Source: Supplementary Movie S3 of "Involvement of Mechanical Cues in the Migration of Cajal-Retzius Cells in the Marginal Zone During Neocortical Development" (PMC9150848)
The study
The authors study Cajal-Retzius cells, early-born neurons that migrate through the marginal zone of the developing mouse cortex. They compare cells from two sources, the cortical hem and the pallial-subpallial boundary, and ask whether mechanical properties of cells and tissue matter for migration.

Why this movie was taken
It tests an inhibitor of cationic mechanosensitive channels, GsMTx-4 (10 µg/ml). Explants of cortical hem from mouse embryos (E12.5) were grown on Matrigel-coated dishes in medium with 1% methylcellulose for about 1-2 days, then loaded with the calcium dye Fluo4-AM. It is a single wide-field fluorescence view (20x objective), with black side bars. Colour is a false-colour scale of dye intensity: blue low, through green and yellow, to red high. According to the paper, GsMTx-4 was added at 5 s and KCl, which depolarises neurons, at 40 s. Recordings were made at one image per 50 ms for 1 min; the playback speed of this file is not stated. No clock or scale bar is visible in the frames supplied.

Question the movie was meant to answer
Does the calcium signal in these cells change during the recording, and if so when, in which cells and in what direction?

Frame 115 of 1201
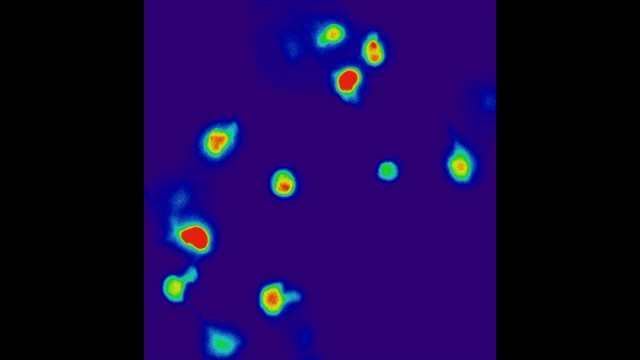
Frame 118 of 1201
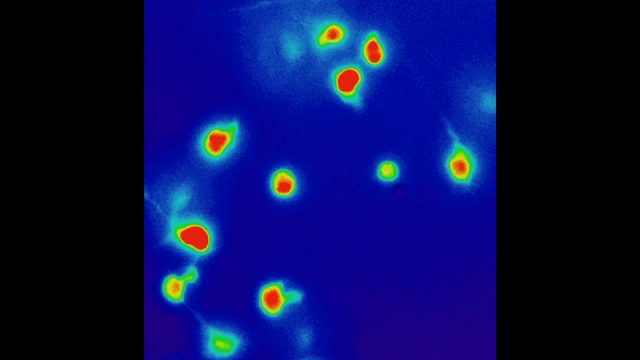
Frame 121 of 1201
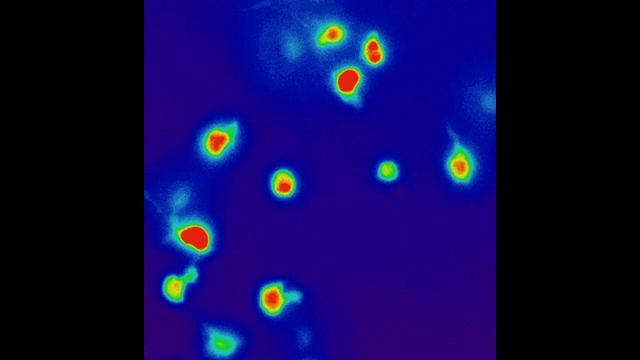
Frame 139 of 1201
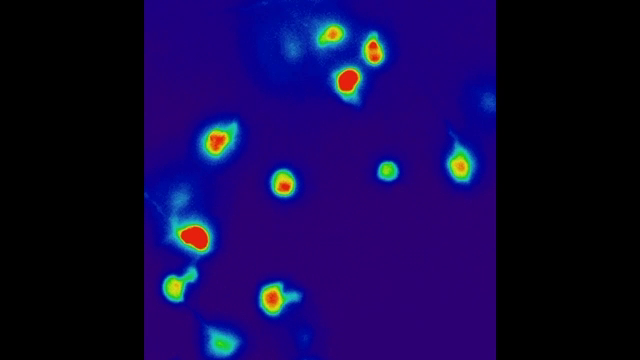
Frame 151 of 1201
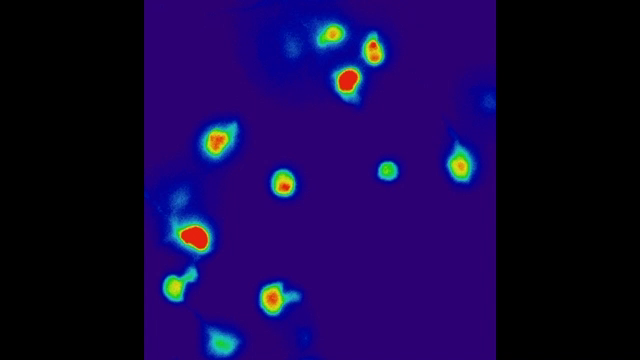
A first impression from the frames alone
KCl may not be late: the two disturbances fit the stated 5 s and 40 s if the times are read at about 24 frames per second. The first brightening begins near frames 112-115 and the second just after frame 955, about 845 frames apart. The paper's additions are 35 s apart, which gives about 42 ms per frame, not 50 ms. At that interval the onsets fall near 4.7-4.8 s and 40 s, matching both stated times. The notes took the 5.7 s and 47.8 s onsets as late additions and discussed a silent period after 40 s. If the quoted times are playback times, or the real interval was shorter, that silence disappears. The main rise (about frames 985-989) then follows KCl by only about 30 frames, just over a second. The match of both onsets to one factor is a calculation; its cause is inferred.

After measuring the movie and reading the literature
KCl is not late; the clocks disagree
The potassium addition only looks late because the paper's graph runs on a clock of 24 images a second, while its Methods say 20 and its supplement says 10, so durations taken from this one recording are uncertain.

Does potassium chloride, which should depolarise these neurons at once, really act eight seconds late in this recording? No. The delay comes from reading one clock against another. No raw timestamps were available, so I can say which clock the figure uses, but not prove which is true.

The movie holds two abrupt events. The first begins near frame 113 and peaks at 118; the second begins near 956 and peaks at 961. Both brighten 11 of 11 measured cells and the cell-free background, as expected if adding liquid disturbs the dish or the light; the authors ascribe the first spike to medium disruption. At the Methods' 50 ms per frame these fall near 5.6 and 47.8 s, whereas the paper says 5 and 40 s. At frame 801, which is 40 s on that clock, 0 of 11 cells step, while the same test finds a large step in 11 of 11 at each real event.

Figure 3E shows the same sequence as the movie: decay, spike, bump, trough, slow hump, second spike, late shoulder. Nine landmarks read by eye give 41.7 ms per frame, or 24.0 frames per second; dropping any one barely changes it. At 20 frames per second the mismatch exceeds five seconds. The landmarks form only two clusters, and within each the estimate is loose (39.5 and 43.0 ms), so precision rests on the long gap between additions. The axis end agrees independently: nine of 11 cells are still on the KCl plateau at frame 1000 and have clearly fallen by 1201, as the figure's traces have by 50 s.

Real time remains open. The Methods predict the observed 1201 frames, so I think the figure axis is probably compressed by 1.2, for an unknown reason. The supplement instead says 100 ms per frame, with additions at 2 and 17 s of a 100 frames-per-second movie, numbers that do not agree with each other.

The biology is little changed. After KCl, nine of 11 cells rise again, eight with half-rise at frames 985-991, roughly 1.2-1.7 s after onset on the two faster clocks and about 3 s on the slowest. The other two are saturated. No silent period needs explaining. Changes after GsMTx-4 keep their shape, but their duration is uncertain by up to 2.4-fold. The '40 s' image in Figure 3D resembles the later rise rather than the addition.

The other two movies cannot test this. The timing is already plotted in the paper; only the mismatch of clocks goes unmentioned. It is a caution for anyone measuring rates from this recording, not a biological finding.

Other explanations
1. True interval about 41.7 ms, Methods nominal: fits the figure and the stated addition times equally well. Against: 1 min at 41.7 ms would be about 1440 frames, and 1201 is exactly 1 min at 50 ms. About 20%; not excluded.
2. True interval 100 ms (supplement): additions at about 11.3 and 95.6 s, recording 120 s. Conflicts with Methods and figure. About 13%; not excluded.
3. KCl really added at 40 s of a 50 ms clock, with cells silent for about 8 s: 0 of 11 ROIs step at frame 801 and the figure puts the jump at 40 s. Under 2%. A perfectly gentle addition would leave no optical mark, so absence of a jump alone is not proof.
4. The quoted times are playback times of the published movie: rejected as the authors describe it. The supplement gives 2 s and 17 s of playback, about 56 frames/s, and its stated 100 frames/s would give 1.1 and 9.6 s. A 24 frames/s intermediate video passed to the analysis software is not excluded.
5. The jumps are light or handling changes rather than calcium: partly true, since cell-free background jumps too and the authors call the first 'medium disruption'. It does not affect timing.

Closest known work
PMC9150848 (source; opened): plots both jumps at 5 and 40 s on a 50 s axis. Left as new: only the 24 frames/s factor and the conflict among three stated intervals.
PMC3866384 (opened, passage): Fluo-4 neuron cultures imaged with a Hamamatsu Orca Flash 2.8 at 20 or 33 frames/s (50 or 30 ms). Same kind of experiment, so 50 ms is an ordinary setting; different cells, no timing conflict.
PMC13686540 (opened, passages): audit listing missing timestamps and imaging intervals as a barrier to quantitative reading. Same general problem; there metadata are missing, here contradictory.
PMC8648560 (not opened; abstract opening): microscopy metadata tool.

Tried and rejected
30, 25, 20 and 10 frames/s as the figure clock. Single-landmark dependence and alternative landmark choices. A hidden event at frame 801. A figure axis cut off at frame 1000. Repeated frames: no zero-difference neighbours among kept frames, though two of three frames were not decoded. The authors' stated playback clock. Companion movies as a second test. Searches for the same timing conflict or a correction found none. Estimating the clock separately inside each event failed as a precise test (39.5 and 43.0 ms).

